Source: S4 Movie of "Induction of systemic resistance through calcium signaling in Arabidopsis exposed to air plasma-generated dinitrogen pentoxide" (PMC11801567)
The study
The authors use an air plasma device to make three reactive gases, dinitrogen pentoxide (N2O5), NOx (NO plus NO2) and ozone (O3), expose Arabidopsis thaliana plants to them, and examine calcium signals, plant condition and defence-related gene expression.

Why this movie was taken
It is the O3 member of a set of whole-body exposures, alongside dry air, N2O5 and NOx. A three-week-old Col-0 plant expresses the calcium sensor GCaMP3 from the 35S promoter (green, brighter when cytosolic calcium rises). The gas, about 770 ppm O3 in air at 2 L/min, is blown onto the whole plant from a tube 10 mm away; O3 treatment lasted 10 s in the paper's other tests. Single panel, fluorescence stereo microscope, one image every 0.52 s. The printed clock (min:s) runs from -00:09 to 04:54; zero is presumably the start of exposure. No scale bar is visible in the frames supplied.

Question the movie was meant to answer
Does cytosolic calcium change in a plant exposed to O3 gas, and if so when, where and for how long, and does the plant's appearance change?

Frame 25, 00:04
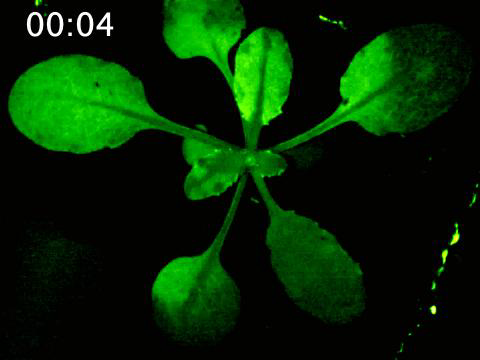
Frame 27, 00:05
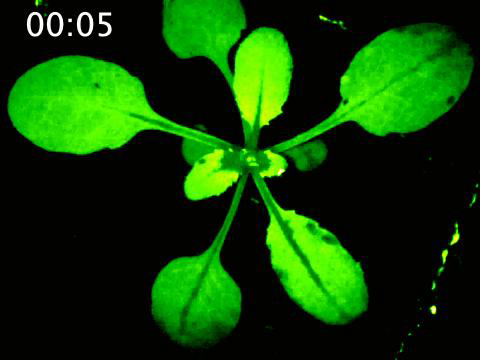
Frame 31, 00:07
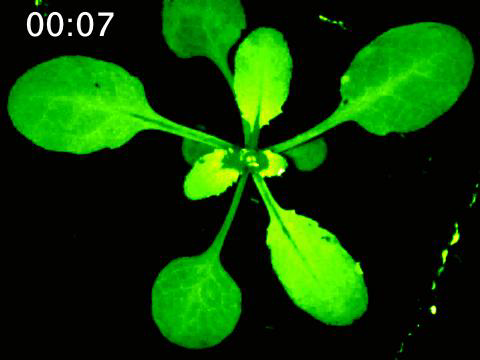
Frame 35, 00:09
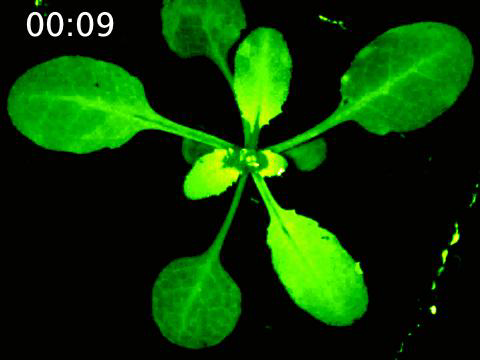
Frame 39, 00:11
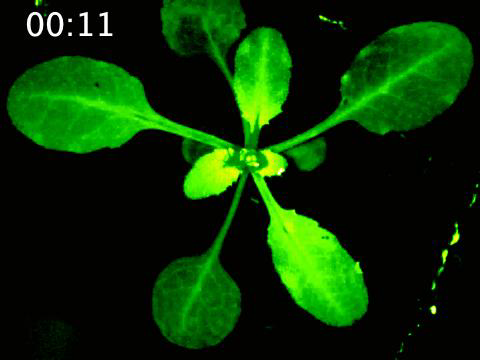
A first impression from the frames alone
Tissue that responds last to ozone keeps its signal longest: late dark islands become persistent bright islands. In the toothed blade, the margin patches still dark at 00:05 lie at about the same places as the patches that stand out bright from 00:13, and one lasts to the end. In the old base-first blade, the distal half is still dark at 00:04 and the far rim at 00:05. That rim is the last lamina to go dark, and a faint cap remains at 04:54. The cotyledon-like leaf has dim blotches at 00:05 and keeps a branched remnant in about the same area. The signal therefore inverts within a leaf. The notes treat the dark patches and the persistent patches mostly as separate puzzles. One explanation is a local ozone dose set by patchy stomatal opening or gas access: high dose gives a fast rise and early loss, low dose a late rise and slow loss. The rule does not hold between leaves, because the other large blade fires early but fades slowly, so leaf age or antioxidant capacity probably also matters.

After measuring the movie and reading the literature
Leaf patches slow to feel ozone fade last
In one plant blasted with strong ozone, patches within a leaf that lit up last, by about a second, tended also to go dark last (clear in 4 of 6 leaves measured), perhaps because they received less ozone or resisted it better, which was not tested.

The tests that would settle cause are missing: no second ozone plant, no dose series, no stomatal map, no viability stain. One test came out against the rule: with fixed brightness thresholds, late onset does not go with late loss in most leaves (2 of 6 positive at level 130). That measure is confounded by pixel brightness, but the whole-leaf rule rests on scaling each pixel to its own rest and peak.

Scaled that way, late-lighting tissue is late to fade in 4 of 6 leaves of this plant (rho 0.92, 0.88, 0.86, 0.61, midvein excluded). The large left leaf is at its null and the small upper leaf below it. At patch scale all 6 exceed their nulls; rotating one map breaks the link in 5 of 6.

The reversal does not need scaling at the islands. All five marginal islands measured, picked by eye in the toothed and old leaves, are darker than nearby lamina at frames 24-27 and brighter at frame 43, one only modestly (images). The old leaf's rim is last on and last off, though its faint final signal is near rest. The cotyledon-like leaf agrees weakly (0.67). The toothed tip does not become brighter than lamina at frame 43, and two persistent patches were not dark islands.

Late tissue also stays lit longer, beyond delay, in 3 of 6 leaves. In three leaves early tissue falls to 0.12-0.18 of rest by frames 61-66, while the late quarter holds 0.82-2.44. That suggests lost sensor or failing cells, in keeping with the reported wilting and lasting damage, but two other leaves stay above rest.

The likeliest account, about 55%, is effective ozone load: tissue that gets less, or resists better, rises later and fails slower. Delivery and resistance were not separated, and patchy stomata are only one route. Tissue type, gas-arrival order and scaling remain rivals. A single dose clock fits poorly: zeros agree in 4 of 6 leaves only.

The rule is not shown for other gases: N2O5 0 of 5 leaves, NOx 3 of 8 regions positive and 5 negative. Dry air gives no response.

The paper reports the spike and rapid fall; Fig 3 averages the plant and has no image at 4-5 s. That uptake and tolerance shape ozone injury is known. Seven searches found no within-leaf onset-loss relation. What is new is that spatial order in one plant: a real but modest detail of an expected dose-injury relation.

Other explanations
1. Tissue type (about 20%): margin, tip, tooth or hydathode-like tissue and midvein are intrinsically slow and hardy. For: islands lie on margins, some by teeth; midveins are late and persistent. Against: the link remains without midvein (4 of 6) and after margin distance is removed. Hydathodes were not identified anatomically. Overlaps with the main account.
2. Gas-arrival order alone (about 15%): explains base-to-tip onset in the old leaf. Against: a pure delay gives slope 1; slope is 3.6-17.8 in 5 of 6 leaves. For: round leaf 1.45, and duration beats null in only 3 of 6.
3. Imaging or scaling artefact (about 10%): for, fixed thresholds fail, lossy video, curling. Against: five islands reverse in unscaled raw brightness by frame 43, dry air gives 0% of pixels doubling v 98% with ozone, no 16-px pattern.
4. General feature of any calcium rise: not supported; N2O5 0 of 5, NOx 3 of 8 positive. Those rises are slower and not destructive, so the comparison is imperfect.
5. Calcium wave from early tissue: unlikely for the islands, since fronts cross a leaf in about 1.5 s and several leaves start together; propagation speed was not calibrated.

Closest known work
Nearest, opened: PMC11801567, same movie. Same: spike, fast fall, injury. New: within-leaf order of onset and loss.
PMC8154098 (opened in passages): ozone sensitivity across Arabidopsis accessions is largely linked to stomatal uptake, but Shahdara damage is not. Same: uptake and internal tolerance both set injury. Differs: genotypes, 350 nL/L for hours, no within-leaf calcium map in passages read.
PMC8231235 (passages): review; ozone enters through stomata, antioxidants and Ca2+ take part. No spatial timing in passages read.
PMC12344094 (passages): SO2 guard-cell collapse and death; related gas injury, no onset-loss map seen.
PMC7332885 (abstract opening only): pore area varies over a leaf; no ozone.
PMC9231731 (abstract opening only): N2O5 and immunity.
Seven searches gave no onset-loss relation; open papers' titles and abstracts only.

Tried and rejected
Fixed thresholds: came out against the rule (2 of 6 positive at level 130), kept as a limit. Fixed delay: poor fit in 5 of 6 slopes. Strict common dose clock: fails in 2 of 6 zeros. Midvein, edge distance or peak as sole cause: not supported. General 16-px compression pattern: not found. Phase-correlation registration: failed for leaves that go dark. Repeat in N2O5 and NOx: not general. Could not be run: second O3 plant, dose series, stomatal aperture or thermal map, ABA closure, viability stain, calcium-insensitive reference fluorophore. Not run: within-leaf test in the local N2O5 movie, nulls for the partial correlations and cotyledon-like leaf.

